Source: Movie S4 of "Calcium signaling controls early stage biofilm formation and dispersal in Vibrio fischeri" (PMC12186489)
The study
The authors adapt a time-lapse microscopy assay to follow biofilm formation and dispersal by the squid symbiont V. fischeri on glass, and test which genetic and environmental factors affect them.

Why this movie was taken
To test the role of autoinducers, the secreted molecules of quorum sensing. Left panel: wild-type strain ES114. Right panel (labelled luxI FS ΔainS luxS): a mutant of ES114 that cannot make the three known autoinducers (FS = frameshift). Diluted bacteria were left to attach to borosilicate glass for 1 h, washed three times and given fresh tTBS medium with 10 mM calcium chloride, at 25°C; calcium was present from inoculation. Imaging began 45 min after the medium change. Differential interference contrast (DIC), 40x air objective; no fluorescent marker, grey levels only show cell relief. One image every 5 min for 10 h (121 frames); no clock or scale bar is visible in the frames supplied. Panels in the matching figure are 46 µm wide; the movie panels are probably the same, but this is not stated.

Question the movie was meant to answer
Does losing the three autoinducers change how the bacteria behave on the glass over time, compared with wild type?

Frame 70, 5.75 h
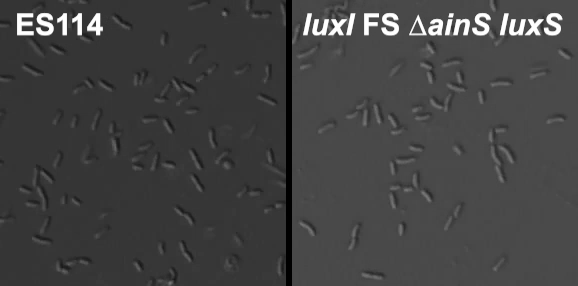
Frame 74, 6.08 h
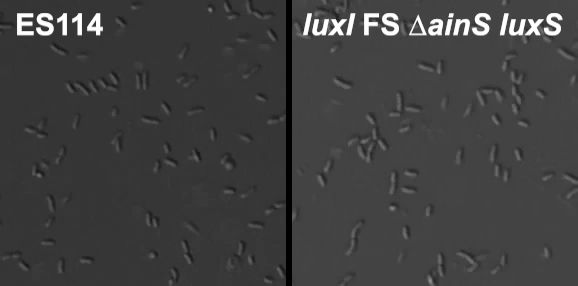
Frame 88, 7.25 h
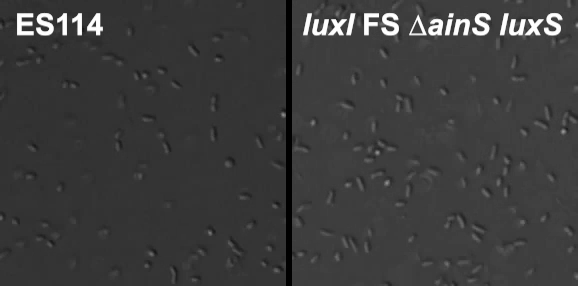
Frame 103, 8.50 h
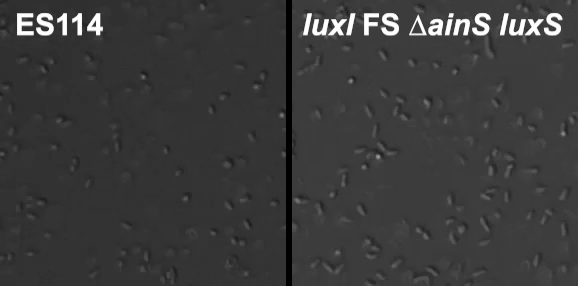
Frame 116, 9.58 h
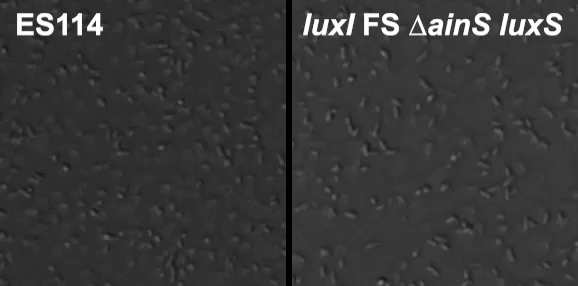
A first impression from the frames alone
A parallel pair of rods appears to stand up together and remain anchored for an hour or more. Two parallel flat rods are present at 5.75-6.25 h. At 6.50 h two compact bright bodies occupy nearly the same place; both are seen until about 7.67 h, and a bright body is still close to that spot in sampled frames to about 9.67 h. The notes report the bright cells but not that they seem to replace the parallel pair. Earlier upright cells often disappeared soon after, so standing was read as a step toward release; here it goes with prolonged retention. Anchoring by one pole as cells shorten could explain it. Replacement by other cells between sampled frames is possible.

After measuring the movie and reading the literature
Dividing cells can leave one daughter on glass
A pair of bacteria that seemed to stand up together had most likely each divided: one half of each stayed on the glass, one of them for about two hours, and the other half left.

Pole identity, tilt and the adhesin cannot be tested in these movies, and one test went against special anchoring: halves left behind on the glass did not stay clearly longer than whole rods.

What is seen is one pair of wild-type cells. Two parallel rods stay on the glass after the colony disperses, and the left one lengthens over 40 min. A mid-rod dip then deepens in the left rod (to 0.7) and less surely in the right (0.48, with a noisy 0.53 earlier). At 6.50 h the upper half of each is left, its upper end where it was. The left lower half is still beside it as a separate piece; the right one was not caught. Five minutes later both are gone from their places. The simplest reading is that both rods divided and one daughter of each remained.

The left daughter looks flat and never brightens. The right one turns round and brighter than 95% of flat rods, so it may be tilted; that is inference. The left stays to 7.83 h. The right holds its place to 8.67 h, where a random spot would look as bright in at most 0.5% of cases per frame. Later the field is too crowded to follow it, so the claimed stay to 9.67 h is not shown.

The event type recurs. In nine panels of three movies, 113 rods were followed by a half-length body at one end, against 39.4 in shifted controls, so about a third are chance. All nine panels exceed control, lapG and bcsA only weakly. The outcome followed 55 of 416 dipped rods (13.2%, control 3.0%) and 25 of 1,603 undipped rods (1.6%, control 1.1%), as division would give. Most dipped rods did something else. Centred short bodies, as standing up would give, were not above control (16 against about 19), though the detector finds only 60% of pasted cases. Strain rates were not compared.

The source-paper passages, Figs 2-4, S1 and S4 treat aggregate area and do not plot the fate of single cells. The nearest opened paper, PMC5856753, shows polar adhesion, stronger at the old pole in E. coli. What is left as new is narrow: in V. fischeri, during and after dispersal, a division can leave one daughter on glass while the other is lost from view. Whether cells do this repeatedly needs pole labels, z-stacks and faster frames.

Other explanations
(1) Two whole rods stand up together, the first reader's reading: about 5%. For: the right body brightens in one step and is round, and its own lower half was not caught alone. Against: both bodies are off-centre, the left lower half is visible, the left body does not brighten. Centred short bodies in the population: 16 events against about 19 expected in shifted controls; the detector found 45 of 75 pasted cases and put 19 of 75 in the half-at-end class, so rare standing is not excluded. (2) Rods leave and other cells land: about 3%. Against: the same two upper ends within 1-2 px in consecutive frames. (3) Shortening or rounding of whole rods: about 1%. Against: halving in one frame with the other half visible. (4) Drift, focus or display artefact: about 1%. Against: steady landmarks. (5) After frame 105, replacement or an overlying cell: about 40%, open.

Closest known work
Nearest: PMC5856753 (passages opened): adhesion of E. coli and P. aeruginosa is polar; in E. coli ablation shows it is stronger at the old pole, and their model gives new poles no links. Same: unequal hold of the two ends of a dividing rod. Differs: growing microcolonies, poles identified. PMC11263347 (passages opened): dividing E. coli under flow held mainly by the old pole. Differs: flow, species. PMC7042694 (passages opened): P. aeruginosa lineages that divide on a surface and then detach. Differs: early reversible attachment. PMC7768729 (passages opened): V. cholerae dispersal by biomass; no daughter fate in the passages. PMC9568603, PMC6581867 (search abstracts only): Caulobacter, attached stalked cell and motile swarmer; upright cells by pili. Left as new: only that such one-daughter outcomes occur in V. fischeri during and after dispersal, in these nine panels.

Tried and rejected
Standing up of two whole rods: rejected by end positions and the visible lower half. Unrelated landing: rejected to frame 105. Orientation as the cause of brightness: medians 31-36 against 52, so not enough. Common uprighting: 16 against about 19. Longer hold of kept halves: not found, 37 of 113 against 231 of 863 at 30 min, and lower next-frame occupancy, 72 of 113 against 661 of 863. Higher null with eight shifts: 39.4, with four: about 37. Repeated shedding by the right body: bodies beside it in frames 97, 100, 106-107, but swimmers are dense. Pole age: the step between frames 69 and 70 is too large to assign. Gallery by eye: most hits look like a dipped or bent rod and then one half; some are end-to-end cells, some bodies vanish a frame later; not scored blind.

